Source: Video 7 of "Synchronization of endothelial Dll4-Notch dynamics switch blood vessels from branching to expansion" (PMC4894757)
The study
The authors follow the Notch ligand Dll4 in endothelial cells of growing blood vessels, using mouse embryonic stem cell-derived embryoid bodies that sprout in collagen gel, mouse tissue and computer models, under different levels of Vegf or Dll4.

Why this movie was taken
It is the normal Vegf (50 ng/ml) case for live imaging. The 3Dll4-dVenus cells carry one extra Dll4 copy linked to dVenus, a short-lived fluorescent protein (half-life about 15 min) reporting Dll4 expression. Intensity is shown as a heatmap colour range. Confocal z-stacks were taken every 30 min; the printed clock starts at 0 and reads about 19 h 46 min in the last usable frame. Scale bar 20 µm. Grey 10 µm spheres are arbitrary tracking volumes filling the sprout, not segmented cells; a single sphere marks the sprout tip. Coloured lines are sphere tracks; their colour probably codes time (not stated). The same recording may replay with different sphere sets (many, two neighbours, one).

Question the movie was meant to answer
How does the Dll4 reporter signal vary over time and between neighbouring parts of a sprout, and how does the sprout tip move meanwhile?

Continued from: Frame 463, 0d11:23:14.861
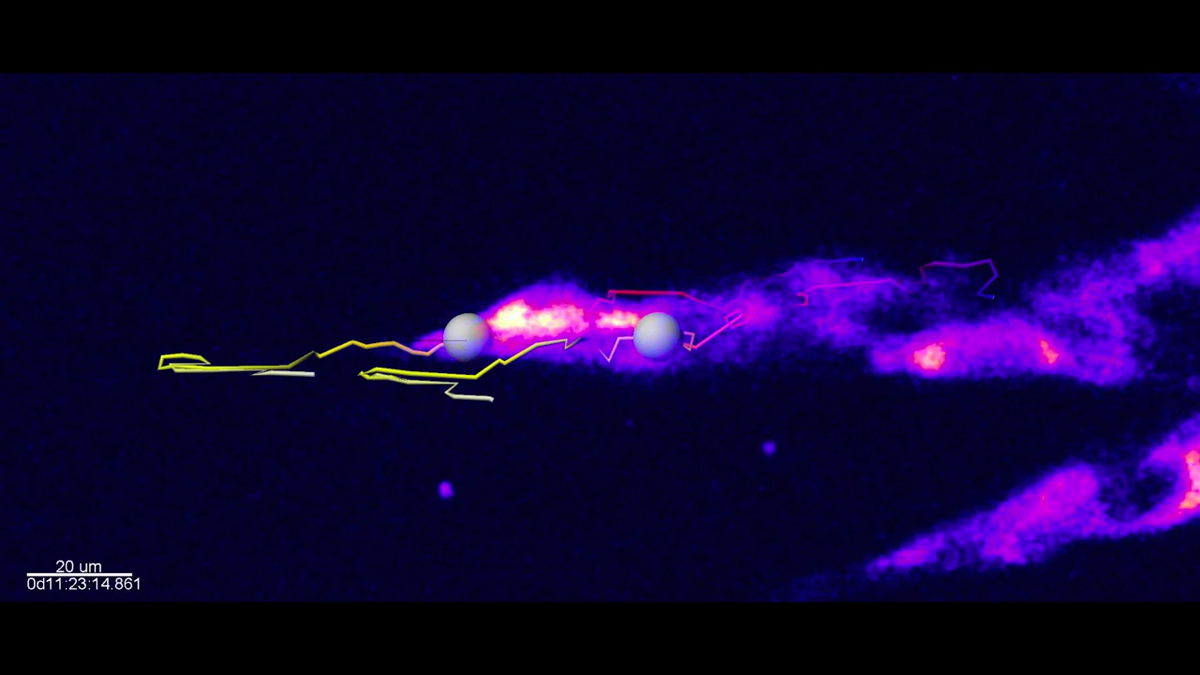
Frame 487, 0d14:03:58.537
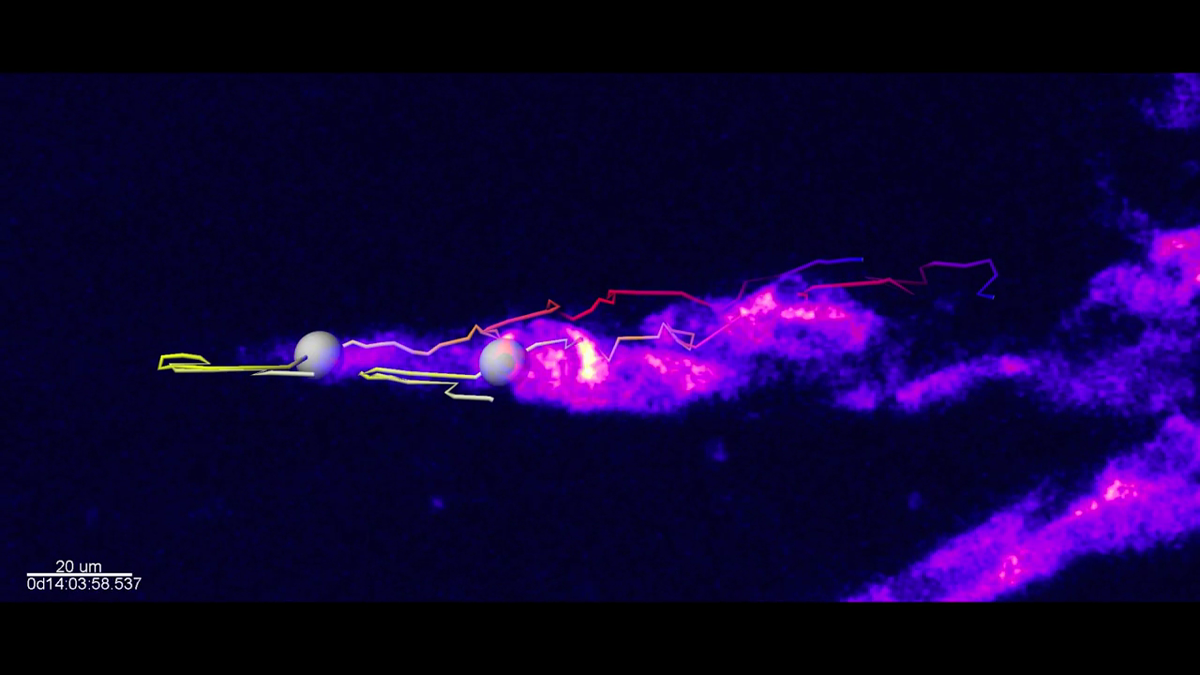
The sprout front makes a sustained push past a zone of high Dll4 expression rather than carrying it along. Both tracked regions advance almost 30 µm, with a slower spell near midway. The dVenus hotspot starts just behind the leading region, fades by 12 h 24 min, and flares again by 13 h 44 min, by which time the rear region has almost reached it. Through this it stays within about 4 µm of the same place in the gel. It is now paired with a bright band about 17 µm behind the rear region, which partly covers the first hotspot. The regions keep a near-constant spacing while this tissue stays put, so they follow the front rather than particular cells. This favours the earlier idea that the tip extends away from high-Dll4 cells, although the dimming and flare suggest that expression also changes, perhaps through Notch feedback. The leading stretch is now thin and dim.

Farther back, the bright base tissue seems to move into the shaft, leaving a thin, weakly labelled strand behind from 12 h 24 min, probably a stretched cell or protrusion. Cell movement may therefore explain part of the base's dimming and the shaft's brightening.

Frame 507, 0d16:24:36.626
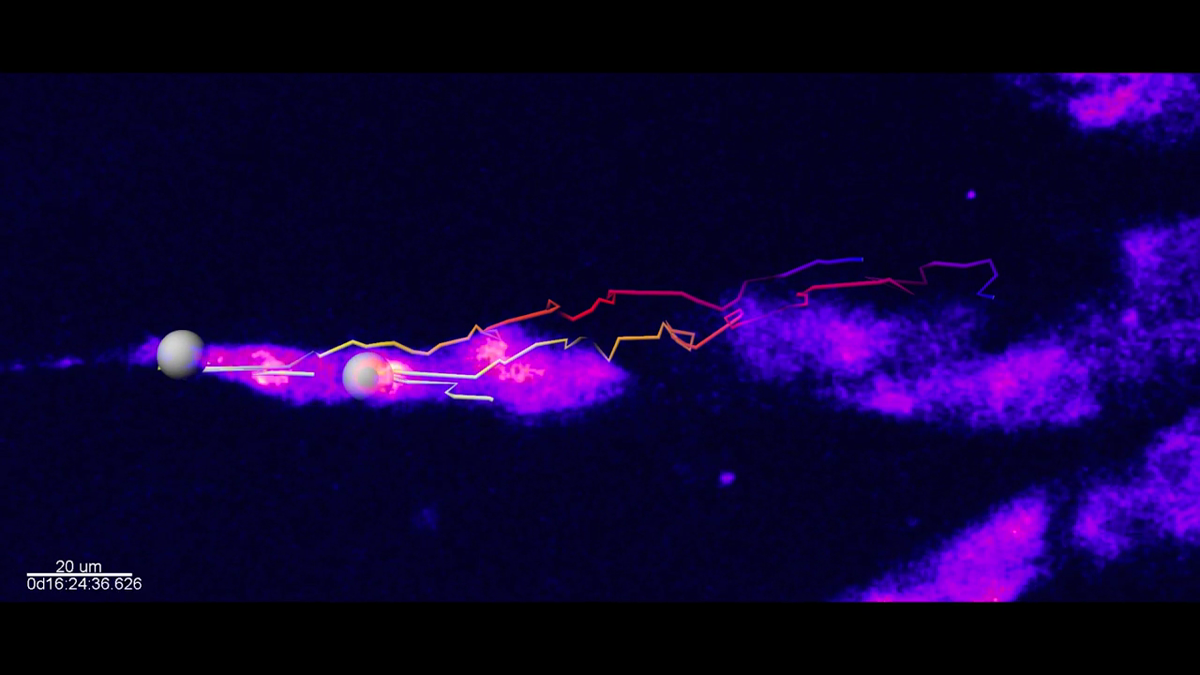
The tracked sprout surges and then begins to slip back, while tissue with high Dll4 expression moves forward behind it. Both tracked regions barely move at first, then advance about 15 to 17 µm between 14 h 44 min and 15 h 04 min and roughly another 10 µm by 15 h 44 min. The tip then slips back about 5 µm, although its thin process still reaches far ahead.

The dVenus hotspot is largest at 15 h 04 min to 15 h 24 min, during the surge, as the tissue carrying it draws its rear forward about 20 µm. The front therefore does not simply leave high-Dll4 cells behind, though compaction could also concentrate signal. By 15 h 44 min it has broken into patches, including some in the formerly dim leading stretch, consistent with Notch-driven switching or cell rearrangement. Signal then fades in the shaft and the lower sprout, while the leading mass keeps a compact strong patch, largely hidden at the end by the rear sphere. A field-wide loss of signal is therefore unlikely, although softer focus may add to the fading behind.

A low-signal gap widens to about 20 µm behind the leading mass, perhaps a stretched or low-Dll4 connection. The thin basal strand broadens into a cell-sized mass, probably a cell body following forward.

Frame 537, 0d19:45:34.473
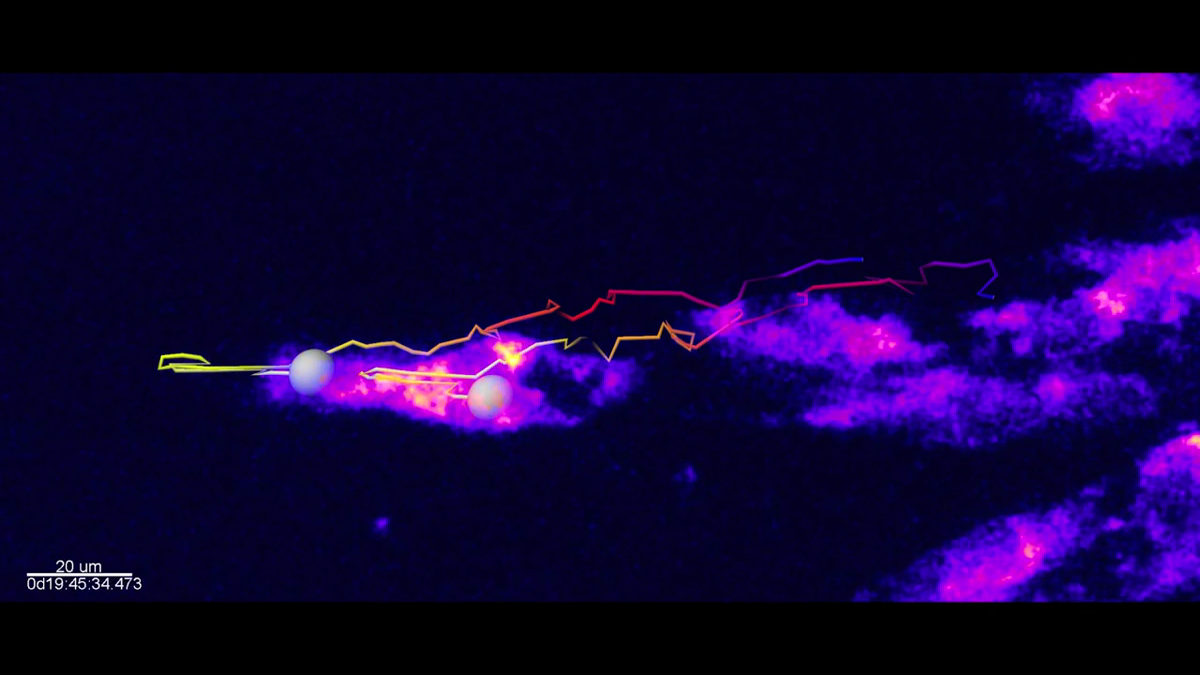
The sprout front pulls back onto tissue that largely stays in place, while Dll4 expression is redistributed within it. Both tracked regions slip back and recover before 17 h 24 min. They then retract about 15 to 17 µm by 18 h 25 min, pause, and lose another 5 to 8 µm by the end. During the main retraction the bright patches themselves shift by 4 µm or less, so the regions follow the retreating tip rather than particular cells, and their steady spacing does not show a pull passed on through junctions. More likely the leading stretch, probably a protrusion, shortens toward cell bodies that hold their position. A faint trace of the thin process remains ahead at 18 h 25 min, so it trails out while the wider stretch behind it shortens.

The dVenus signal starts as several patches, fades overall by about 18 h, strengthens behind the rear region at 18 h 25 min, then is strongest between the two regions. The leading mass shortens by about 20 µm between 17 h 24 min and 19 h 25 min, so compaction may concentrate the reporter; Notch-driven switching remains possible. A low-signal space opens behind the rear region, perhaps a lumen or low-Dll4 cell.

The shaft dims, then partly recovers as two strands, on a different schedule from the front, which favours local regulation.

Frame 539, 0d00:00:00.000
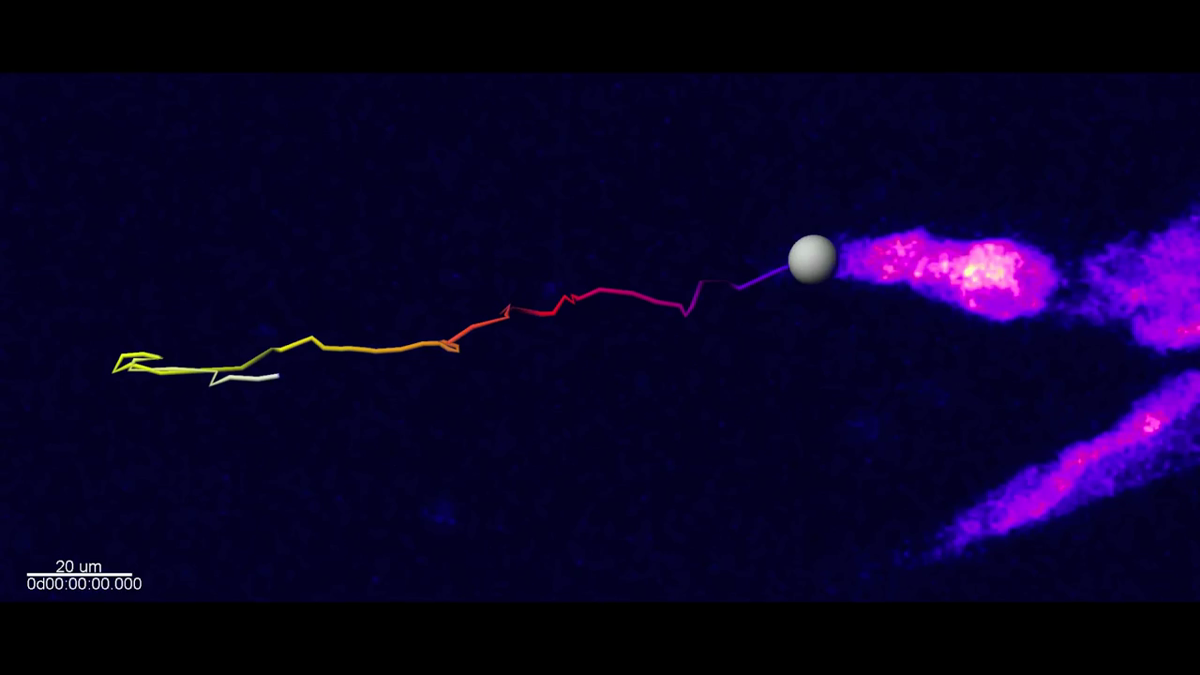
The recording has restarted with only the sprout tip marked, so the sprout's apparent jump back is not biological. With the tissue behind the tip unobstructed, Dll4 expression at the front appears as two zones: a moderate patch about 17 µm behind the marked tip and the strongest dVenus about 34 µm behind it, in a thick, rounded rear part. These could be two neighbouring cells at different Dll4 levels, as Notch feedback would allow, or one elongated cell whose thicker body gives more signal; no cell borders are labelled. The marker hides the tip itself, so Dll4 there cannot be judged.

The tip's track, drawn for the whole recording, shows mostly forward invasion of roughly 130 µm with brief reversals, then a final withdrawal of about 30 µm. It closely parallels the earlier two-region tracks, as expected if those arbitrary spheres were placed at set distances behind the tip. The likeness therefore does not show that tip and cell bodies move as one unit.

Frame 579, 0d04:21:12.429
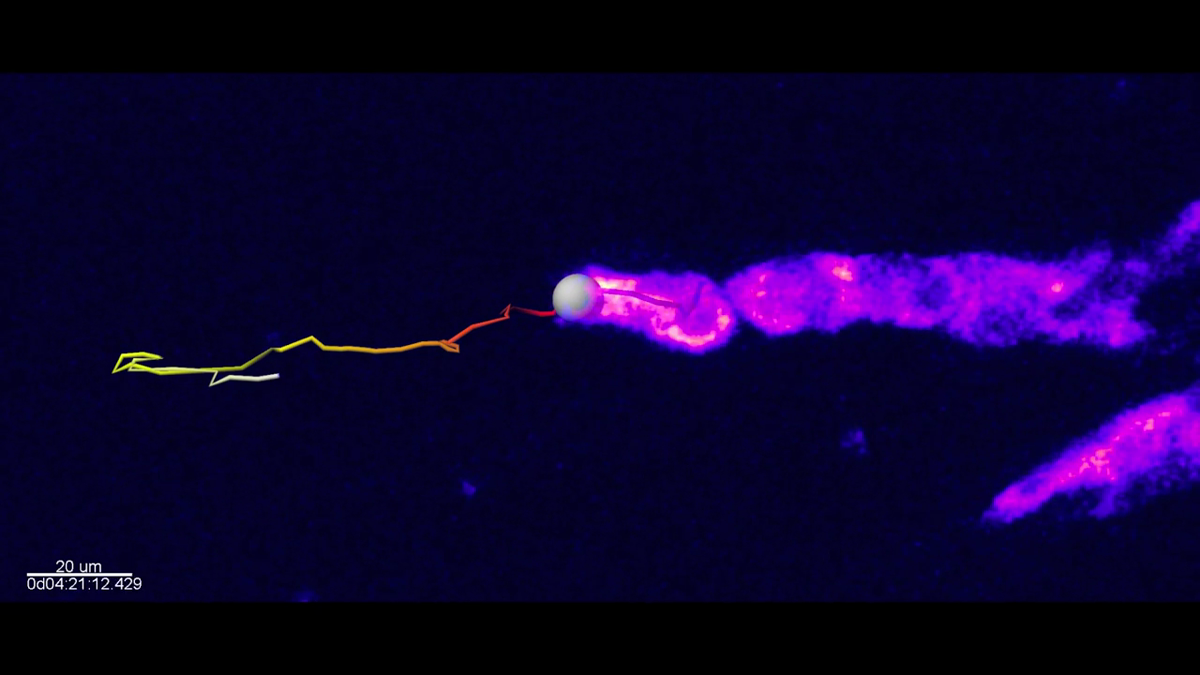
The tip keeps invading the gel while Dll4 expression behind it falls, then returns in a new pattern. It advances about 45 µm in all, steadily until 2 h, barely at all to 2 h 40 min, then about 10 µm in the last 40 min.

The initial rear hotspot is gone by 1 h 20 min. By 3 h 41 min dVenus flares within roughly 10 µm of the tip, with separate bands about 30 and 45 µm behind. High Dll4 can therefore occur close to the front during advance, so the dim leading stretches seen later are not a fixed feature. Notch feedback could re-pattern neighbours this way. Both sprouts look dim and diffuse at 2 h and sharper afterwards, so focus may exaggerate the swing.

A constriction now isolates a 30 µm leading mass, probably one or two cells. Its rear has a bright rim around a dimmer centre, perhaps a nucleus or small lumen. The lower sprout instead withdraws about 10 µm after 2 h 40 min as its dVenus rises, so the two sprouts move independently.

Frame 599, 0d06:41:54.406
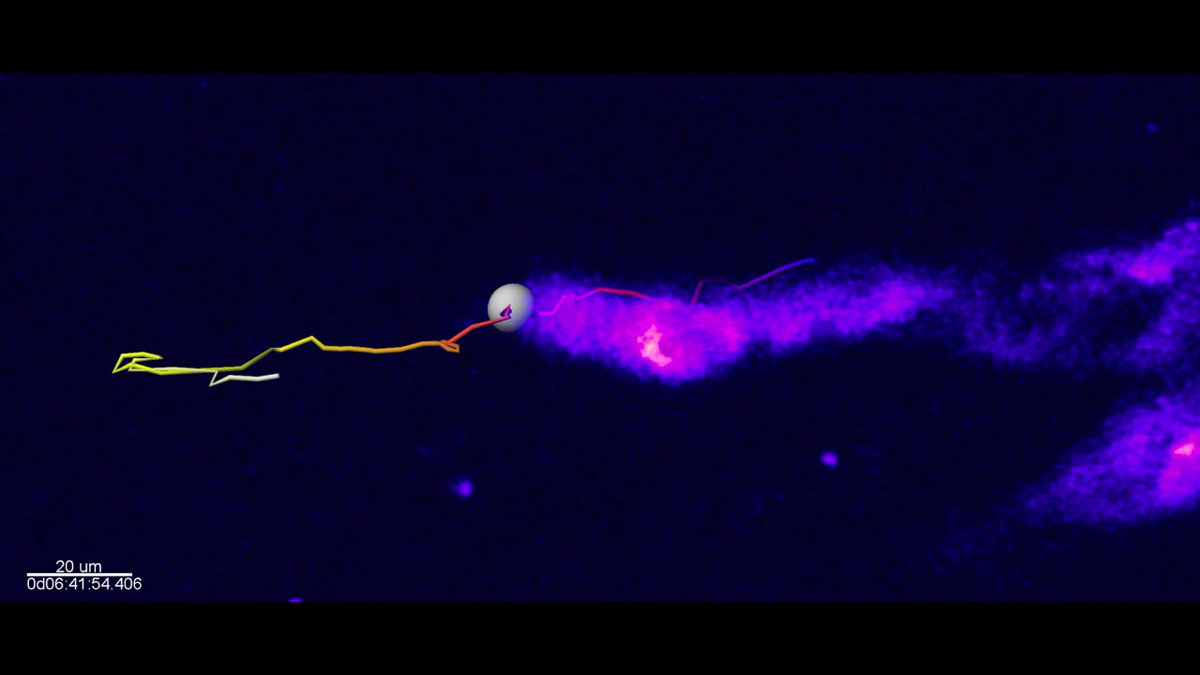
The tip pauses and then resumes invading as Dll4 expression behind it shrinks from two zones to one. It barely moves until 5 h 21 min, gains about 6 µm by 6 h 21 min, then another 5 to 6 µm in 20 min. The dVenus patch about 10 µm behind it is strong at 5 h but faded by 6 h, while a second hotspot persists about 26 to 28 µm back and moves forward with the tip. A high-Dll4 cell is probably travelling just behind the front, perhaps keeping Dll4 low in the leading cell through Notch.

The constriction behind the leading mass closes by 5 h, so it was transient. The shaft then dims and narrows, and the base fades to faint strands around a low-signal space, perhaps stretched cells or a lumen. Both sprouts blur by 6 h, so softer focus may exaggerate this fading.

The lower sprout's bright leading end withdraws about 15 µm by 5 h 21 min, then becomes a faint, broad front as Dll4 signal strengthens farther back.

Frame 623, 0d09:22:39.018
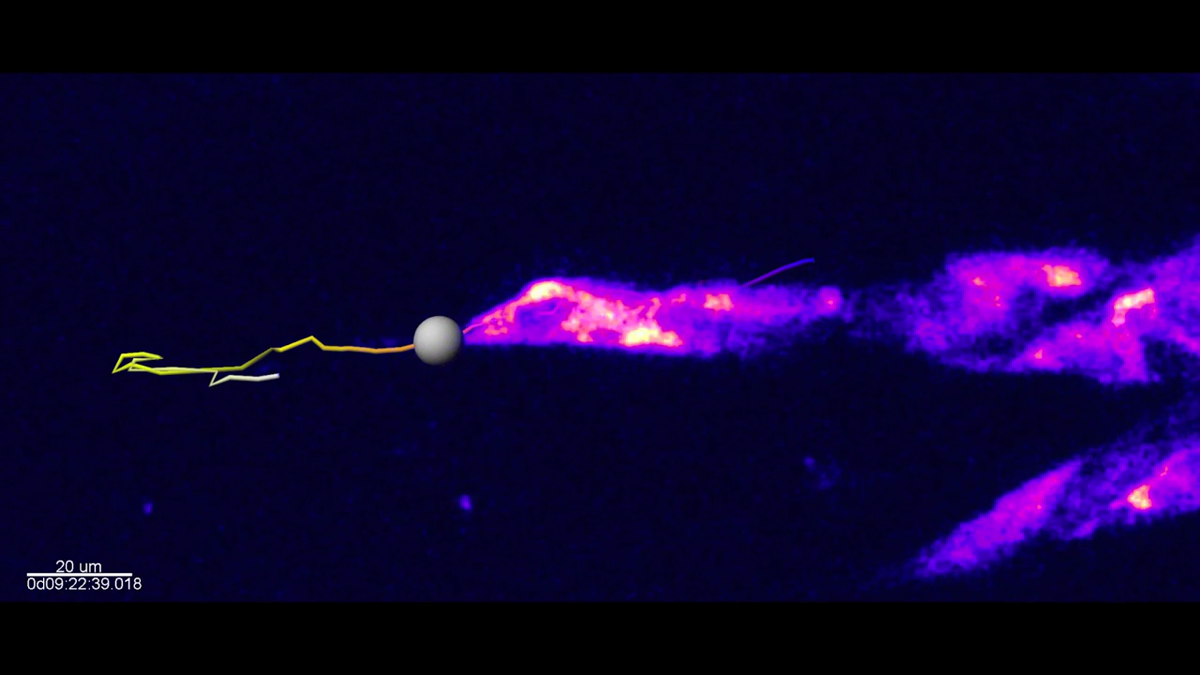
The sprout front pauses, then surges past its high-Dll4 zone, before strong expression spreads forward. The tip barely moves until 8 h, gains about 12 µm by 8 h 42 min, then slows. Its blunt front tapers as it goes, as expected if a leading cell elongates or protrudes into the gel.

The dVenus zone intensifies nearly in place, so the tip leaves it roughly 33 to 45 µm behind. This weakens the last note's idea of a high-Dll4 cell travelling with the tip. By 9 h 22 min another strong patch lies about 20 µm behind the tip, along one edge. Notch-driven switching or high-Dll4 tissue moving up could both produce this.

At the base, faint strands give way to rounded, cell-sized masses around a shrinking low-signal space, probably cell bodies moving in. Bright spots appear there and in the lower sprout by 8 h 42 min, after the front. The lower sprout's leading end re-extends about 15 µm after 8 h. Sharper focus or shared Vegf input may contribute to the overall brightening.

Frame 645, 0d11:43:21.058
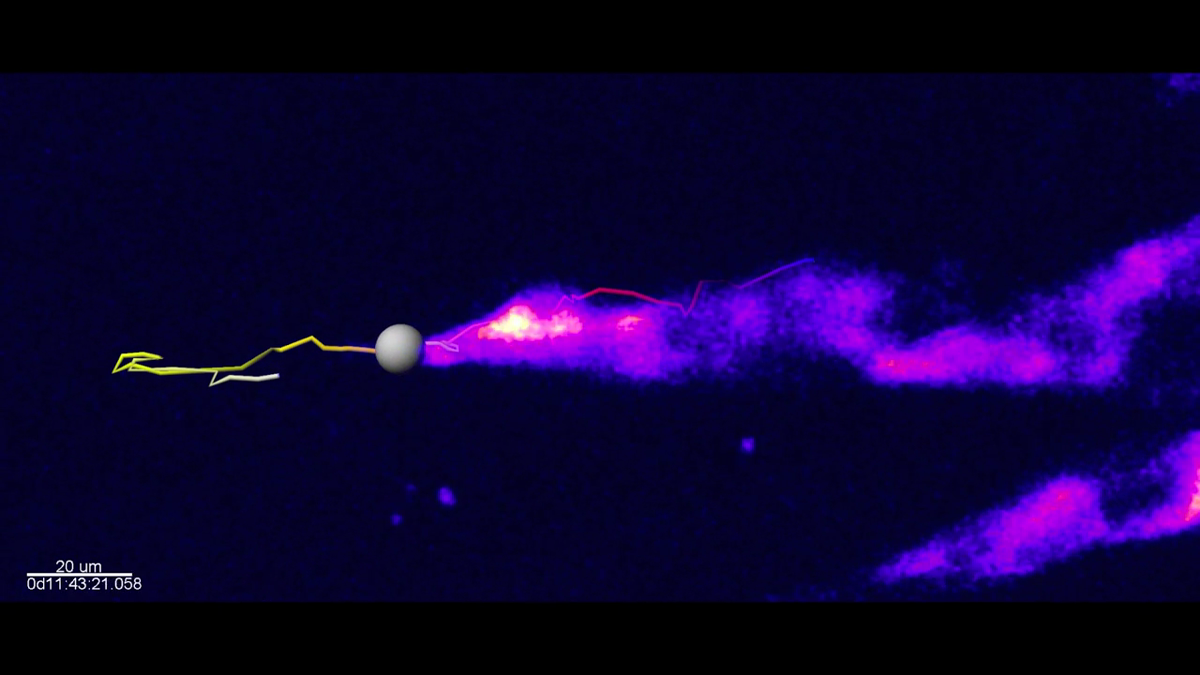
The front pauses while Dll4 expression switches from the back of the leading mass to just behind the tip. The tip slips back about 3 µm by 10 h 02 min and waits until 10 h 43 min, then gains about 9 µm in an hour. By 9 h 42 min a dVenus flare lies within roughly 10 µm of the tip as the rear hotspot fades, consistent with Notch feedback between neighbours. It stays strong as the tip leaves it about 22 µm behind, so high Dll4 accompanies both stalling and renewed advance.

Tissue at the base streams forward faster than the tip. A bright lower patch travels about 40 µm into a thin strand, which thickens while its front edge barely moves, probably as a cell body enters its own leading process. The upper mass also joins the shaft, closing its low-signal gap. Movement therefore explains much of the basal fading earlier read as local regulation, though softer focus contributes at the end.

The lower sprout's low-signal gap becomes a rounded space bordered by a thin strand, perhaps a stretched cell.

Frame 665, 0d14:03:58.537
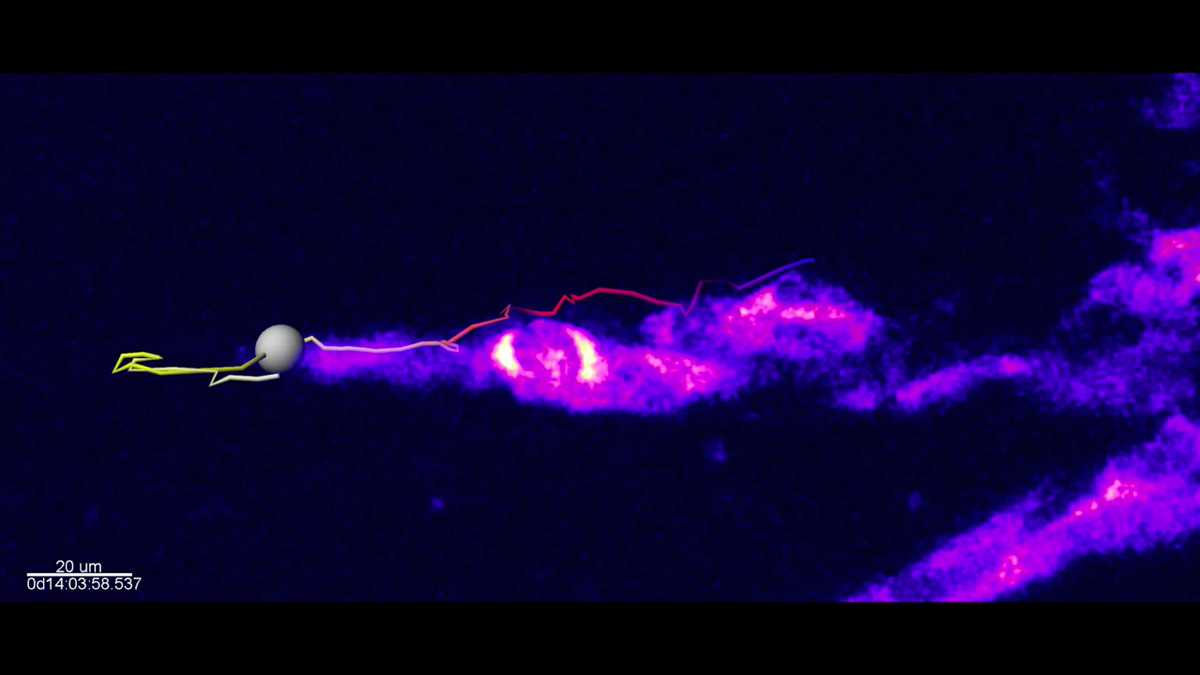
The tip pushes forward by thinning out, while strong Dll4 expression stays behind and re-forms in nearly the same place in the gel. The tip gains about 23 µm, slowing to roughly 1.5 µm between 12 h 43 min and 13 h 03 min before its fastest advance at the end. The leading mass draws out into a dim stretch, as expected of an elongating cell or large protrusion. The dVenus hotspot weakens, flares again by 13 h 23 min, and then forms two bright arcs about 15 µm apart around a dimmer centre, 44 to 59 µm behind the tip. This could be a rounded cell with a dim nucleus, two abutting cells or a small lumen.

Basal tissue enters the shaft by 12 h 43 min, where new bright spots appear. The strand left behind later thickens and brightens, suggesting a cell following forward.

In the lower sprout, the thin border strand thickens as the rounded space closes, so that space was probably a gap between moving cells rather than a low-Dll4 cell.

